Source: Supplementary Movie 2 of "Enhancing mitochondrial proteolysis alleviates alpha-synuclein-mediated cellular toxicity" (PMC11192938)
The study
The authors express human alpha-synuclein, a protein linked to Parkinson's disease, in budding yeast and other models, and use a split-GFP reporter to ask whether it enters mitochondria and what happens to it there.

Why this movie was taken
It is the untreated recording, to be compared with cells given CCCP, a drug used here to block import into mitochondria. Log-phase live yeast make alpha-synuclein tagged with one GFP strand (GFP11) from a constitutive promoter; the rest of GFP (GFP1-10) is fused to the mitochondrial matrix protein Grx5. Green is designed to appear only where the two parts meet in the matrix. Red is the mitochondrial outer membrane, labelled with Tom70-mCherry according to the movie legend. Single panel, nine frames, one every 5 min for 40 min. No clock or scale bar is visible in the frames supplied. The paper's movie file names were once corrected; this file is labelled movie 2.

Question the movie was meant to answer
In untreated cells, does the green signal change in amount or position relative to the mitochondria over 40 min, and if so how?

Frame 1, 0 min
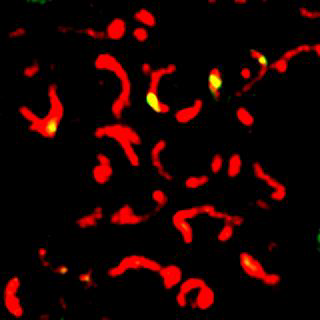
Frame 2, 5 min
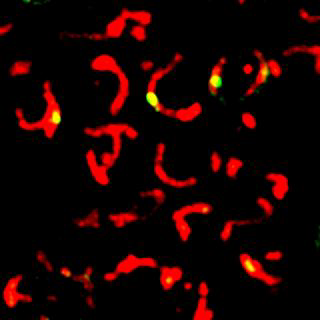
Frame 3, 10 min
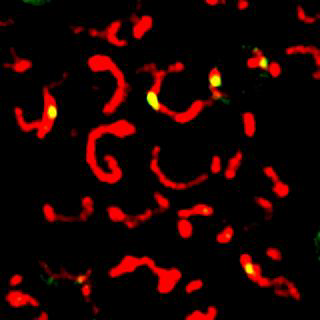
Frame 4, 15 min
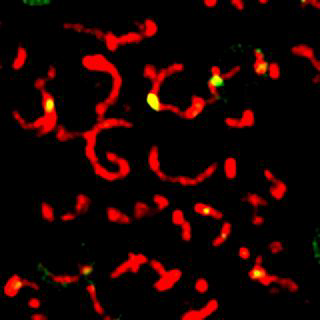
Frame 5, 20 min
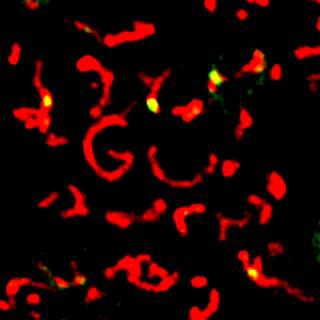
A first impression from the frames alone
The alpha-synuclein cluster sits where its mitochondrion repeatedly breaks and rejoins. Seen: the neighbouring segment is separate at 0 min, continuous at 5-15 min, separate at 20-35 min and joined again at 40 min. The gap opens and closes beside the same nearly stationary focus, which lies at a bend or junction when joined and at the base or tip of the remaining arm when separate. The leftmost focus is similarly at its fork when the clump below separates at 40 min. Inference: the deposit may mark or create a preferred fission and refusion site, or both may sit at a cortical anchor. This goes beyond the notes' point that the focus does not spread. Caveats: segments crossing focus could mimic breaks, and there are very few events.

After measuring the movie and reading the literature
One mitochondrial gap reopens near an alpha-synuclein spot
In one of four yeast cells with a lasting alpha-synuclein spot, a mitochondrial tubule appears to join, part and rejoin 1-2 micrometres away, but such gaps also recur in cells with no spot and are not reliably nearer to spots than chance.

What could not be tested comes first. This movie has no depth, no matrix marker and no label for the division machinery, so neither scission nor any role of the deposit can be shown.

Yeast mitochondria are a few tubules under the cell surface that divide, fuse and slide all the time. The question is whether an alpha-synuclein deposit marks where one breaks and rejoins. One of the reader's two examples stands. In the central cell, the red link between the arm with the brightest deposit and the thick segment is absent at 0 min, present at 5-15, absent at 20-35 and back at 40. The authors' outlines put both in one cell. But the gap or thinnest neck is 13-28 px from the deposit's centre, about 1-2 um by the Fig. 4a bar, in a cell under 6 um wide.

The second example fails: the leftmost deposit and the clump below it belong to different outlined cells. Such false joins are common: 20-46 of 83-120 automatic events cross cell outlines.

Are joins and splits nearer to deposits than other mitochondrion in the same cell? Counted one by one, yes (24 within 20 px, 15-17 expected, at two thresholds). Counted by cell, no: mean rank is 0.42-0.54 where 0.5 is chance, in 6-8 cells, at nine threshold pairs. A modest bias could be missed. One result leans the reader's way: sites that both join and split occur in 4 of 4 cells with a lasting deposit, but 4-6 of 16 without (p = 0.087, 0.026, 0.014). Only two or three deposit-free cells have as much mitochondrion, and two of these also show such sites, so size may explain it. Distances disagree between cells: 4-6 px in one, 19-29 in another. Event rates do not differ significantly. The other movies cannot decide.

The source paper uses this movie for signal level; Fig. 4a displays the sequence without comment, and the supplementary pages viewed do not map breaks. The nearest opened paper, from the same senior author, shows that fission occurs preferentially near another matrix aggregate, with Dnm1 beside it, while fusion position is unaffected (PMC10703421). The fission half would be a new case of a known kind; the refusion half runs against that evidence and may simply be fresh tips meeting (inference).

Judgement: one apparent join, break and rejoin near, not at, a deposit. Ordinary remodelling or a link moving out of view suffices. Deposit-biased fission remains about one in five.

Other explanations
1) Deposit biases FISSION nearby (about 20%). For: published for another yeast matrix aggregate, with Dnm1 and Mdv1 beside it (PMC10703421); reversing sites in 4/4 focus cells; after the 20 min split the arm ends at the focus. Against: no cell-level enrichment; size-matched comparison undecided; no fission marker.
2) Deposit marks fission AND refusion (about 5%). For: one gap closes twice; three of four lasting-focus cells have reversing sites within about 18 px of a focus. Against: own-cell rank is not consistently low; in the closest study fusion placement is unaffected by aggregates and occurs mostly at tips. Two fresh tips are the natural place to rejoin (inference).
3) Shared cortical anchor (about 5%). For: focus moves about 10 px in 40 min and lies near the outlined cell edge. Against: no Num1 or cortex marker; matrix aggregates are themselves slow.
4) Purely optical gap from 3D movement or clipping (about 35%, overlapping with the best explanation). For: 5 min interval, red clipped, 0.5 um z-steps, projection not stated in passages read. Mixed: red area. Against: levels of 0-4 in gaps of 0.5-1 um.
5) Neighbouring cells overlapping: accepted for the leftmost example, rejected for the central pair.

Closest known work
PMC10703421 (opened, passages read), Sun ... Li 2023, sharing senior author Rong Li. Same: budding yeast, matrix protein aggregates, live 3D imaging of fission and fusion. Fission is biased towards the aggregate (133 events, 42 cells, p about 1e-7), about 89% of fission in aggregate-bearing mitochondria is near it, and Dnm1/Mdv1 localise beside it. The discussion suggests alpha-synuclein may act similarly. Differs: model misfolded protein (mitoFluc), not alpha-synuclein; fusion position is NOT affected by aggregates. What would be left as new: the alpha-synuclein case and repeated reversal at one site, neither established here.
PMC11192938 (source, opened): alpha-synuclein puncta and fragmentation, no site mapping.
PMC9725753 (not opened; abstract): fission and fusion machinery share ER-contact nodes; no aggregates in the part seen.
PMC6851186 (not opened; abstract start): split-GFP for alpha-synuclein inside mitochondria; nothing on break sites in the part seen.

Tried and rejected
Pooled event test within 20-25 px: looked positive, not upheld with cells as the unit. The first null used one frame while events used two, inflating significance; corrected in a check. Brightest-red mock foci in cells without GFP foci rank 0.48-0.61 against 0.42-0.54 for real foci: slightly favours real foci, untested. Recurrence in focus against focus-free cells: positive at two of three thresholds, undecided when size-matched. Drift: under 2 px per step, cannot open a gap. Positive control: the event finder recovered all three central transitions. Limits: 40 min outlines applied to earlier frames; clipped, 5-minute, single-view data; post-hoc choice of cells.

